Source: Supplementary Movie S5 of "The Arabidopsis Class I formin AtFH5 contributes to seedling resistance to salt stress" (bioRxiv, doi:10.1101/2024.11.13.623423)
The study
The authors examine the Arabidopsis formin AtFH5, a transmembrane protein that helps organise actin. They tag it with GFP, follow where it sits in tissues and cells, apply membrane trafficking inhibitors and salt or osmotic stress, and compare mutant seedlings with wild type.

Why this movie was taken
It is part of the work on which membrane compartments carry AtFH5. Nicotiana benthamiana leaf epidermal cells were transiently transformed with two constructs, AtFH5-GFP (constitutive ubiquitin promoter) and ARA6-RFP, a late endosome marker, and imaged live by confocal microscopy 48 h after infiltration. No drug or stress treatment is mentioned. Single merged panel: AtFH5-GFP green and ARA6-RFP magenta, inferred from the paper's usual colours; overlap looks whitish. Grey circles are drawn on the frames; the legend does not explain them. The printed clock runs from 00:00 to 00:55, probably minutes:seconds, though the unit is not stated. Scale bar 10 µm.

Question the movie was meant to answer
How are the AtFH5-GFP and ARA6-RFP signals arranged relative to each other in living cells, and how does this arrangement behave over time?

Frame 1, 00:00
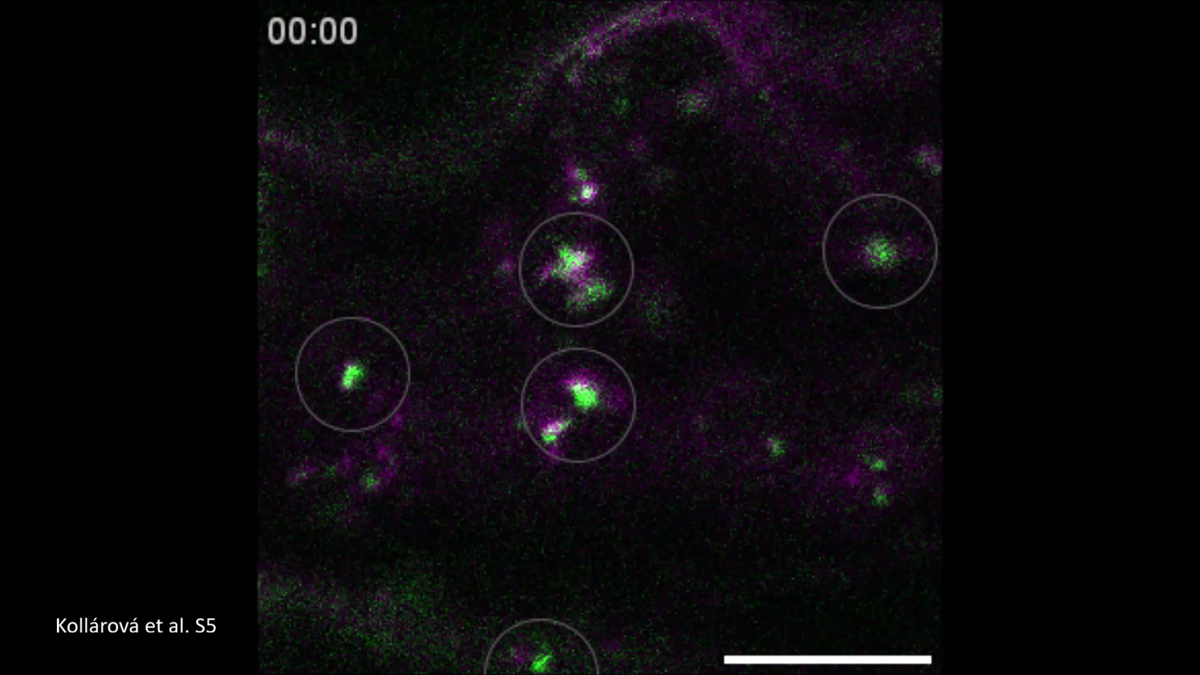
These are leaf epidermal cells, in which a large vacuole normally presses the cytoplasm into a thin layer and strands, where actin and myosin carry organelles. AtFH5 is a membrane-spanning formin: its cytoplasmic domains can nucleate and organise actin, so the membrane that carries it could become a site of filament assembly. As an integral membrane protein it should travel by vesicle traffic, through the secretory pathway and possibly back by endocytosis. ARA6 is a plant-specific Rab5-type GTPase found mainly on multivesicular late endosomes, which sort cargo for the vacuole, and partly at the plasma membrane. The movie asks whether the two proteins share a compartment or sit on neighbouring ones that stay together.

At the start, AtFH5 is concentrated in discrete bodies about a micrometre across, some gathered into larger clusters. ARA6 overlaps them only partly: in the central clusters it abuts or caps the AtFH5 bodies, while the outlying bodies are mostly AtFH5 with little ARA6. The offset differs in direction between bodies, so a simple channel misalignment is unlikely, though movement between channel scans could contribute. Weak ARA6 along the curved cell margin probably marks peripheral cytoplasm or plasma membrane. Adjoining membrane domains or separate, touching organelles could both explain this; persistence of the pairs as they move would indicate a physical link.

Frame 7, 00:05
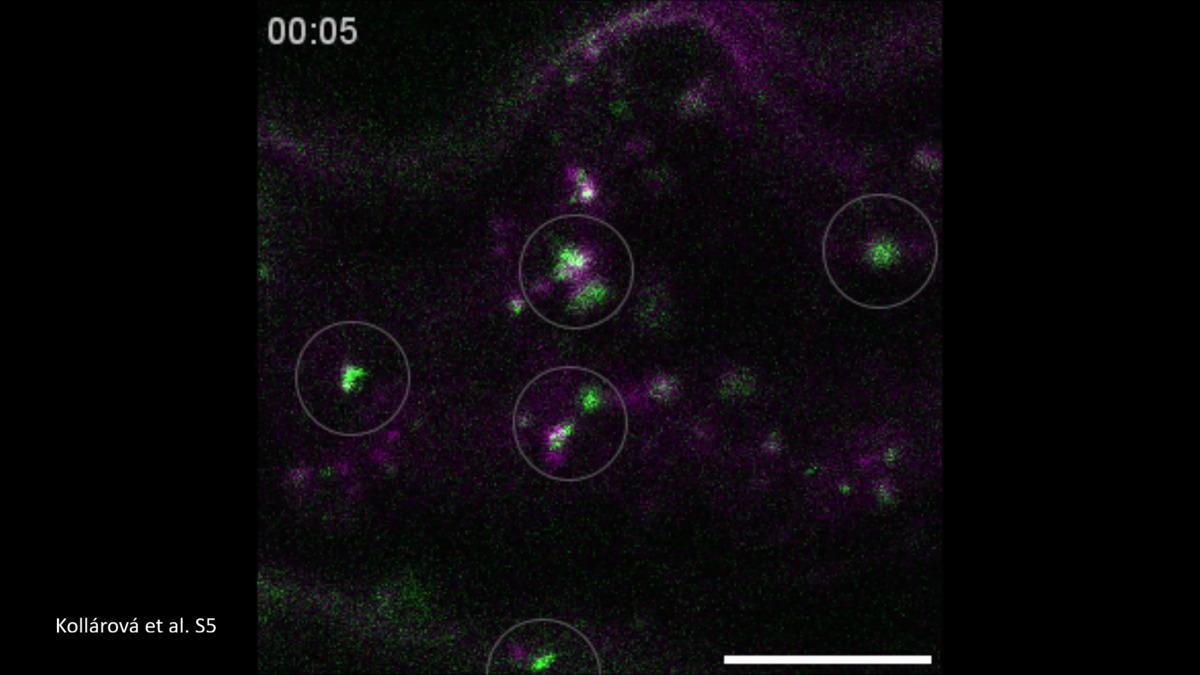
The AtFH5 compartments split into nearly stationary and mobile ones over this step. The left, right and lowest marked bodies barely move, and the upper central cluster keeps ARA6 between and against its two AtFH5 bodies. Such stillness suggests anchoring or confinement, perhaps by actin, though no actin is labelled here.

The lower central group rearranges. Its larger AtFH5 body loses about half its signal and most of its ARA6 cap, while a body carrying both markers appears almost 4 µm away, with faint ARA6 in between. If part of the group moved there, its net speed was near 0.7 µm/s, assuming the clock counts seconds, plausible for myosin-driven transport. The new body carries clearly less than was lost, so arrival from another focal plane, or focal drift of the original body, is equally possible. The smaller body stays paired: its bright ARA6 still lies against it, and a dimmer ARA6 patch stays at its lower end, about 1 µm off. Some associations therefore persist while others look separable, which favours touching organelles slightly over fixed domains.

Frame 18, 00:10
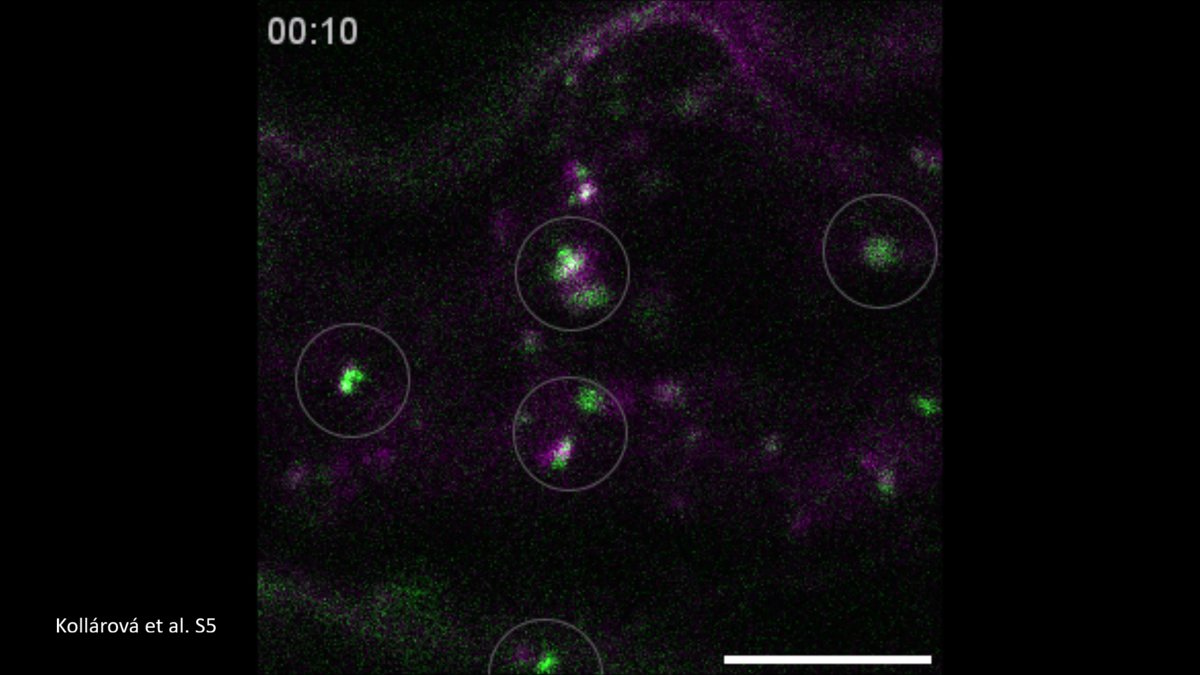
The paired compartments now behave as though they are physically linked. In the lower central group, the pair shifts by roughly 0.9 µm, away from the AtFH5 body beside it, which stays put. Its bright ARA6 travels with it, still overlapping, while the dimmer ARA6 patch now lies along the pair's flank rather than at its end, as if the parts were rolling around each other while attached. Membrane contact or a shared actin environment could hold them this way; reshaping of one compartment with two domains remains possible.

The upper cluster again keeps ARA6 between and beside its two AtFH5 bodies, and the left, right and lowest bodies hardly move, extending the case for anchoring. The dual-marked body about 4 µm from the lower group also stays nearly in place, so if it was transported there, it has paused.

Elsewhere turnover is faster: several small AtFH5 bodies vanish and a bright one appears near the right edge. Five-second sampling cannot distinguish rapid transport from movement through the focal plane.

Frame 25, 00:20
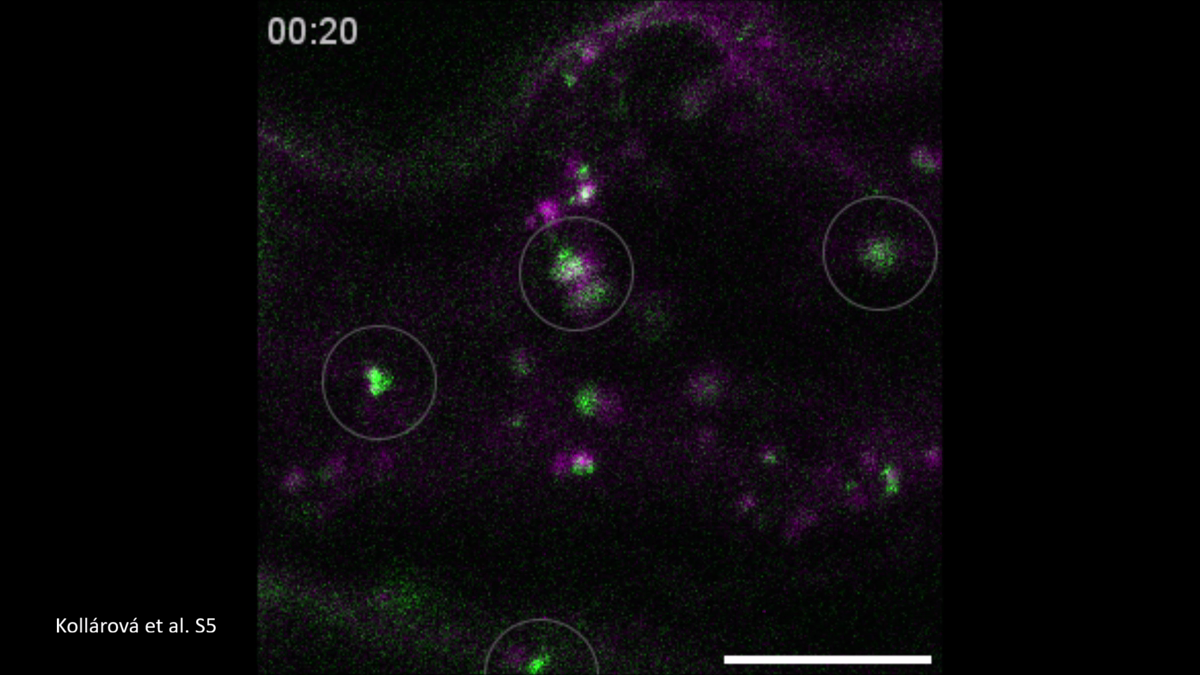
The AtFH5 compartments alternate between pausing and moving, and much of their ARA6 goes with them. The left marked body stays put until 00:15, then shifts about 1.3 µm by 00:20, with its small ARA6 overlap kept along the same flank as during the pause. My earlier reading of it as anchored was too strong: it was tethered only temporarily, or paused on its track. Because the overlap sits on that flank both at rest and after the shift, it cannot be just a lag between channel scans, and the two markers probably share or tightly join one body. The lower pair moves about 0.9 µm in each step and changes direction between them, yet keeps ARA6 against and over AtFH5. This strengthens the case for a physical link, though not for one shared membrane.

The large AtFH5 body above that pair stays still with a dim ARA6 neighbour. A faint dual-marked body appears to approach the upper cluster and then retreat, as if it switched tracks or was held only loosely. An ARA6 body with little AtFH5 nears the same cluster and brightens, perhaps by entering focus, so some late endosomes carry little of the formin.

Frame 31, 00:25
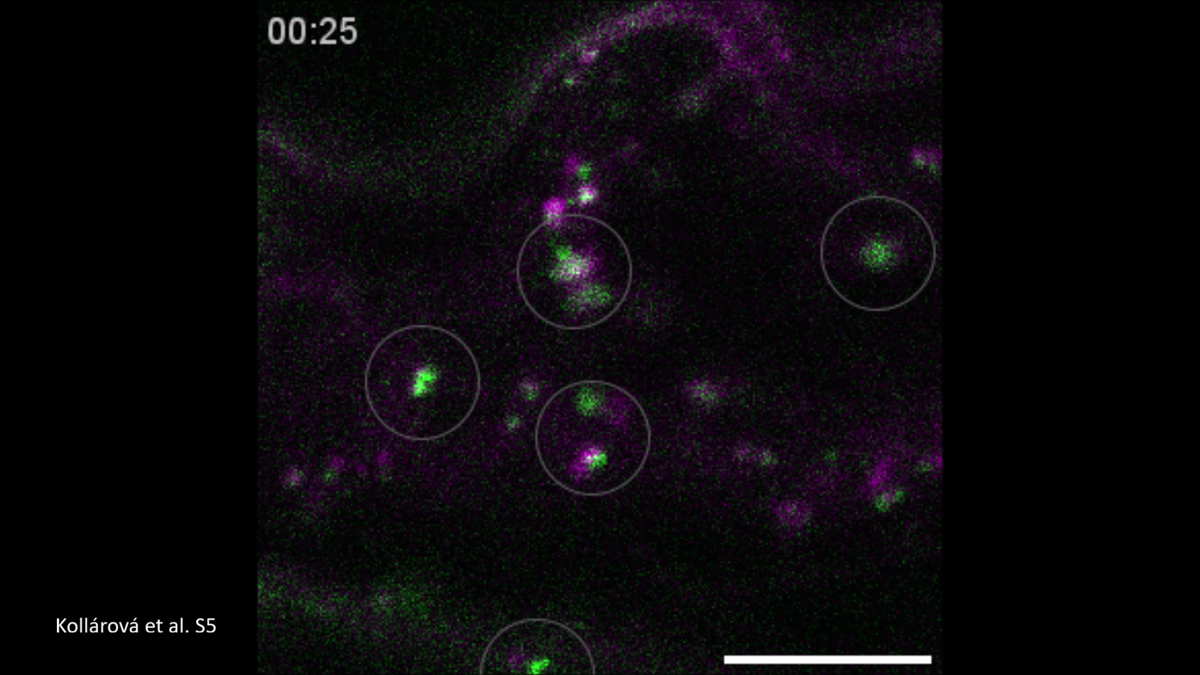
The left AtFH5 compartment is now in sustained transport. It travels about 2.2 µm toward the central clusters, a net 0.45 µm/s if the clock counts seconds, after 1.3 µm in the step before. Two successive displacements after a long pause fit release from a tether and myosin-driven movement along actin, though cytoplasmic flow could also carry it. Its small ARA6 overlap travels with it on the same, now trailing, flank, so the body keeps its orientation as it moves.

The lower pair shifts by only about 0.7 µm and again turns, with AtFH5 now beside ARA6 rather than beneath it. By contrast, the dim ARA6 neighbour of the still AtFH5 body above draws away by roughly half a micrometre, so this contact looks looser. The ARA6-rich body by the upper cluster now shows whitish overlap on its lower edge, so it may carry more formin than I suggested, or lie over an AtFH5 body. The upper cluster and right body remain confined.

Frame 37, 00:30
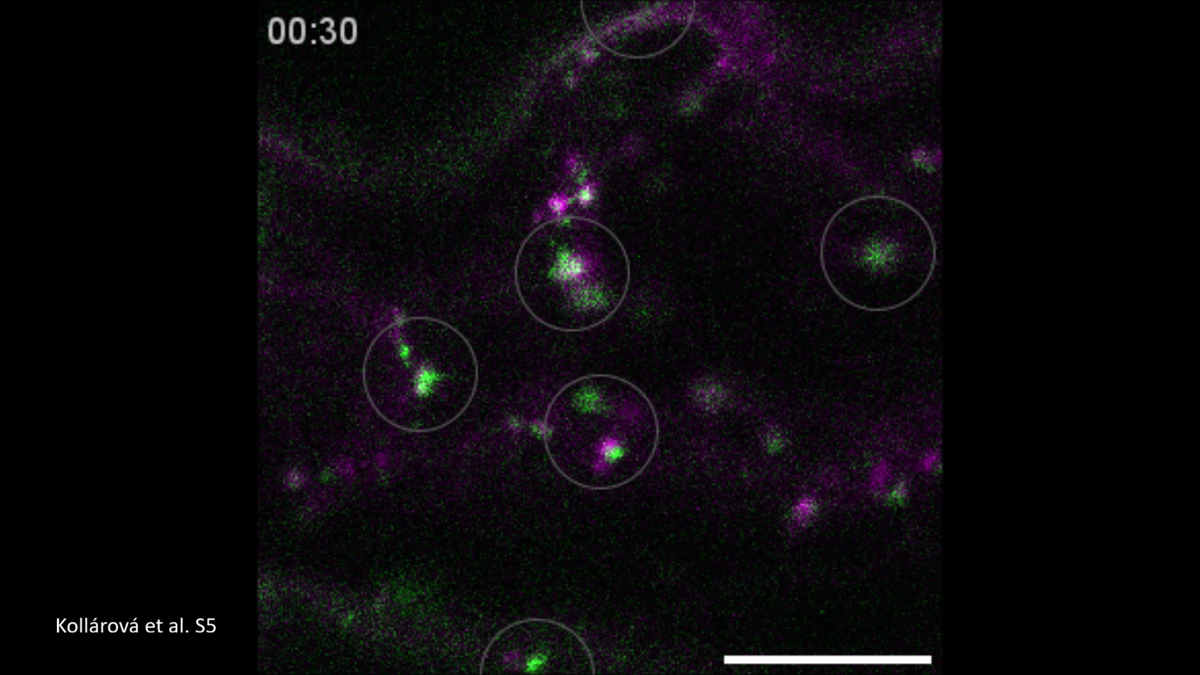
The left AtFH5 compartment has stopped again: after covering about 2.2 µm in the last step it moves barely 0.1 µm, still with its small ARA6 overlap on the same flank. Its run was therefore a short burst between pauses, which fits myosin-driven stop-and-go movement better than steady cytoplasmic flow. A small AtFH5 spot now lies about 1.8 µm from it, off to one side of its path, with faint ARA6 beyond in a line. The body has lost no measurable AtFH5 signal, so a separate carrier arriving along a crossing strand is more likely than a shed fragment, though one frame cannot decide.

The lower pair travels about 1 µm while AtFH5 stays on the same flank of ARA6, so it can translate without rolling, which supports attachment. The still AtFH5 body above is left further behind by its dim ARA6 neighbour, confirming that contact as loose. The ARA6-rich body shifts slightly away from the upper cluster, leaving a small AtFH5 spot nearby, so its earlier edge overlap was probably partly a neighbour.

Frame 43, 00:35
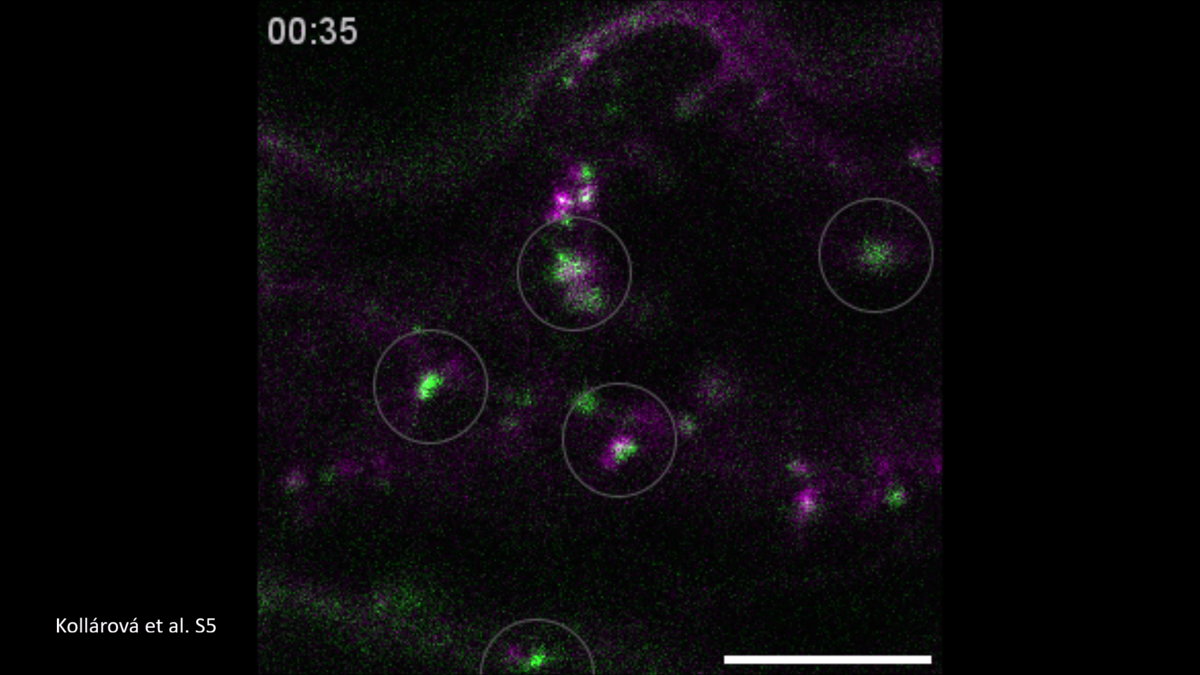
The compartments mostly hold their positions, while their small neighbours come and go. The left AtFH5 body remains paused, moving about 0.3 µm and keeping slight ARA6 overlap on the same flank. The AtFH5 spot that lay near it is gone and the main body shows no clear gain, so fusion has no support here. A faint spot about 2.7 µm away could be the same carrier moving off, which would fit a separate, passing vesicle better than a tethered fragment.

The lower pair moves about 0.5 µm, with AtFH5 again on the same flank of ARA6 and somewhat more overlap, so this attachment has outlasted another step. The dim ARA6 body shifts by a similar amount in the same direction while the AtFH5 body above stays put; it probably shares the pair's actin track or cytoplasmic strand, so I may have wrongly treated it as that body's partner.

A small dual-marked body appears beyond the pair, from an unclear origin. The upper cluster and right body remain confined, and the ARA6-rich group above stays gathered, consistent with persistent local tethering.

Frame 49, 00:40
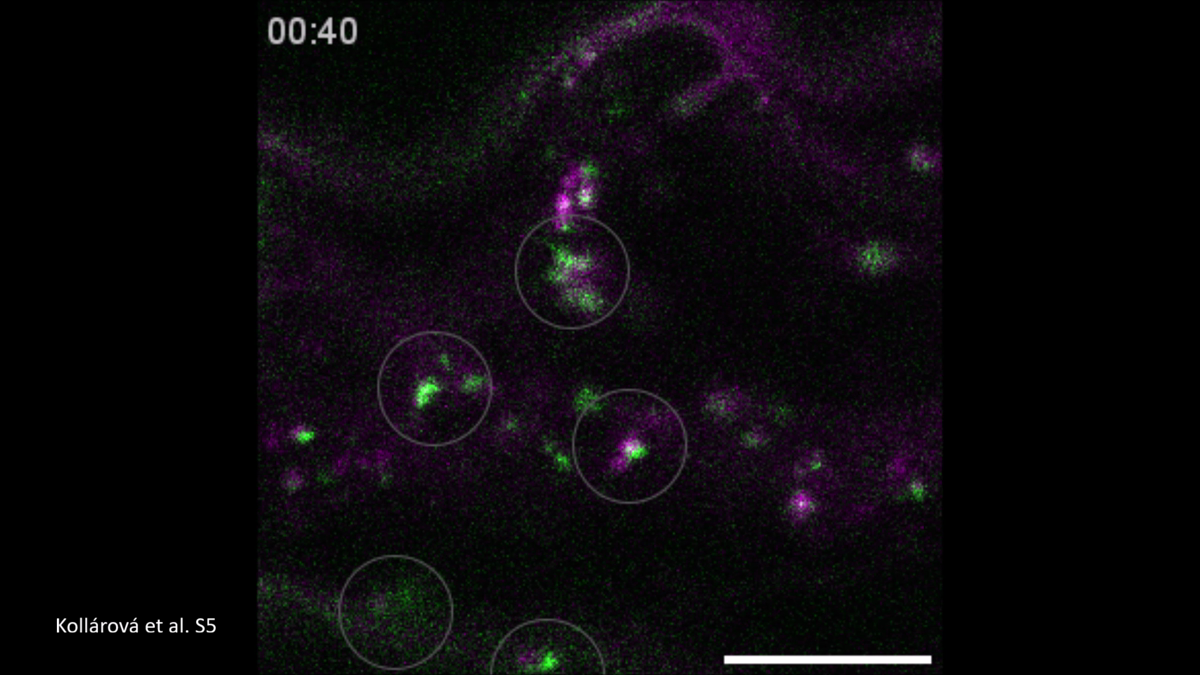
Two AtFH5-ARA6 pairs now shift without coming apart, which extends the case for physical attachment to a second pair. The lowest marked AtFH5 body moves about 0.6 µm with ARA6 still on the same side, while the lower central pair moves about 0.5 µm, AtFH5 remaining on its leading flank. The AtFH5 body above stays put, so this is local movement rather than tissue drift.

Small AtFH5 carriers gather elsewhere. Two spots now lie about 2 µm from the paused left body; one may be the faint carrier seen earlier, moving back, which would suit repeated visits or a shared strand, but neither visibly fuses. A bright AtFH5 body with ARA6 on one side appears farther left, and AtFH5 spots with little ARA6 appear beside the lower pair; their origins are unresolved.

The upper AtFH5 body becomes more forked around ARA6 without leaving its place, through either reshaping or rearrangement of several tethered bodies. The right body remains still and mostly AtFH5.

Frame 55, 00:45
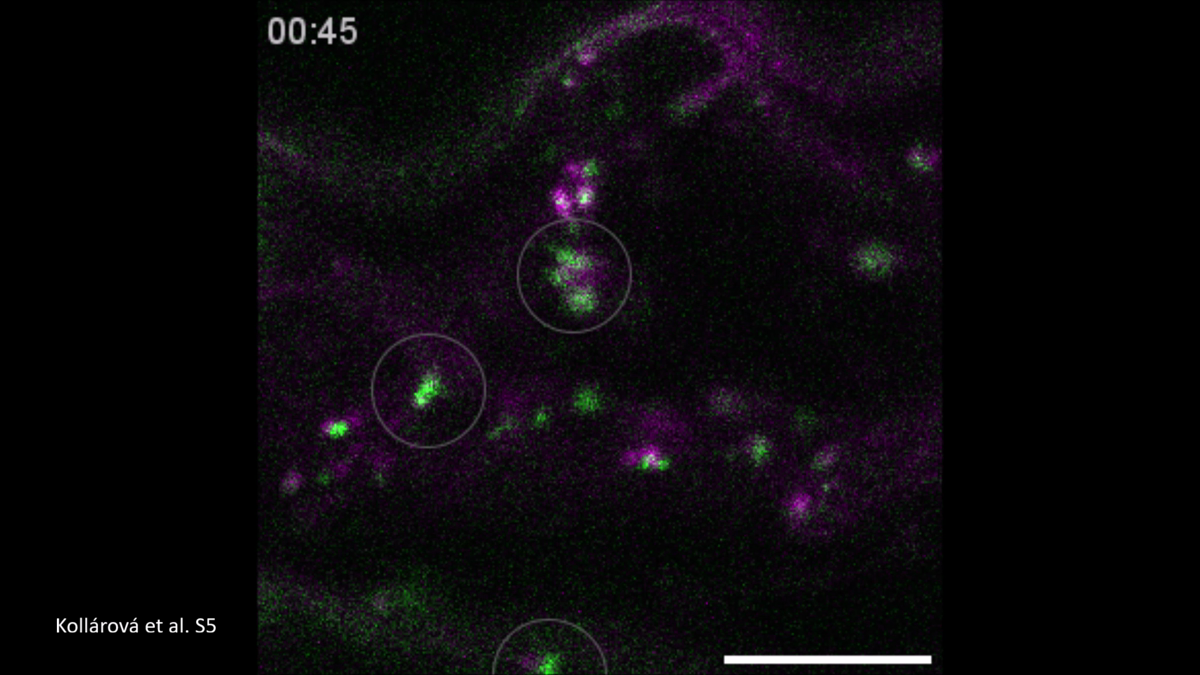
The paired compartments keep their attachment through a longer move, while the small AtFH5 carriers turn over around them. The lower central pair shifts about 1 µm, with AtFH5, now in two lobes, still along one flank of ARA6, and the AtFH5 body above it again stays put. That still body has now lost its last visible ARA6 neighbour. The bright AtFH5 body at far left travels about 1.7 µm toward the paused left body, a net 0.3 µm/s if the clock counts seconds, which fits another myosin-driven run. Its ARA6 was mainly on one side and now appears on both, so the partner may have rolled, or a second late endosome may have joined it.

Both spots beside the paused left body are gone. That body stretches slightly and gains only about a tenth in AtFH5 signal, so passing visits are more likely than full delivery by fusion.

The upper cluster remodels in place: AtFH5 now forms several patches curving around a central ARA6 zone, as if separate compartments crowd around late endosomes. In the ARA6-rich group above it, the two neighbouring bodies both show whitish centres. Some late endosomes there probably carry AtFH5 themselves, so contact and true sharing may coexist, although stacked organelles could look the same.

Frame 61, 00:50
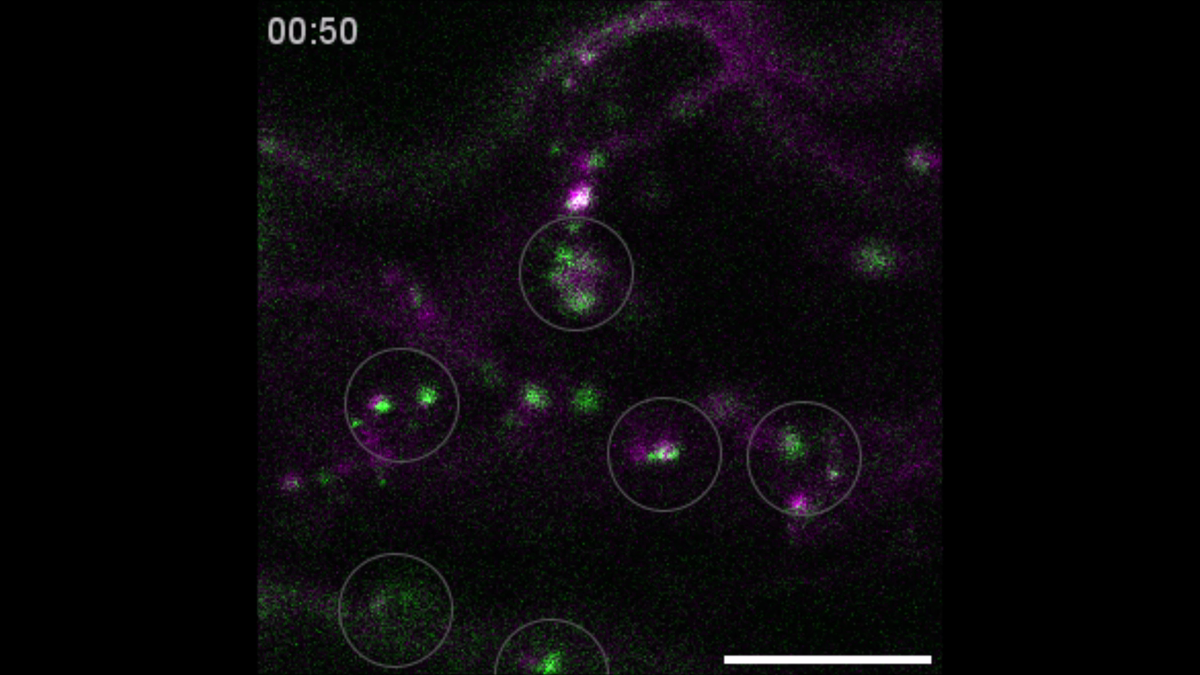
The paused left AtFH5 compartment changes abruptly: what remains there is round and compact, with about half its former AtFH5 signal and a third of its ARA6. At the same moment a bright AtFH5 body with some ARA6 appears about 5 µm away, next to the still AtFH5 body, carrying roughly the missing amount. The stretched left body may therefore have split, with one half run along a strand at about 1 µm/s if the clock counts seconds. The separation itself falls between frames, and a change of focus plus an unrelated arrival would look the same.

The far-left AtFH5 body makes a second run of about 2.4 µm (net 0.5 µm/s) and lies about 2.2 µm short of the left body. Its ARA6 now trails on one side only, so the second ARA6 patch seen last time was probably a passing neighbour.

In the ARA6-rich group, two bodies about 1.1 µm apart give way to one bright, strongly overlapping body. Late endosomes can fuse, but close docking or stacking in depth would look the same. The lower pair moves about 0.7 µm with its markers more overlapped and ARA6 extending behind, so attachment persists while orientation changes. The upper cluster and right body stay confined.

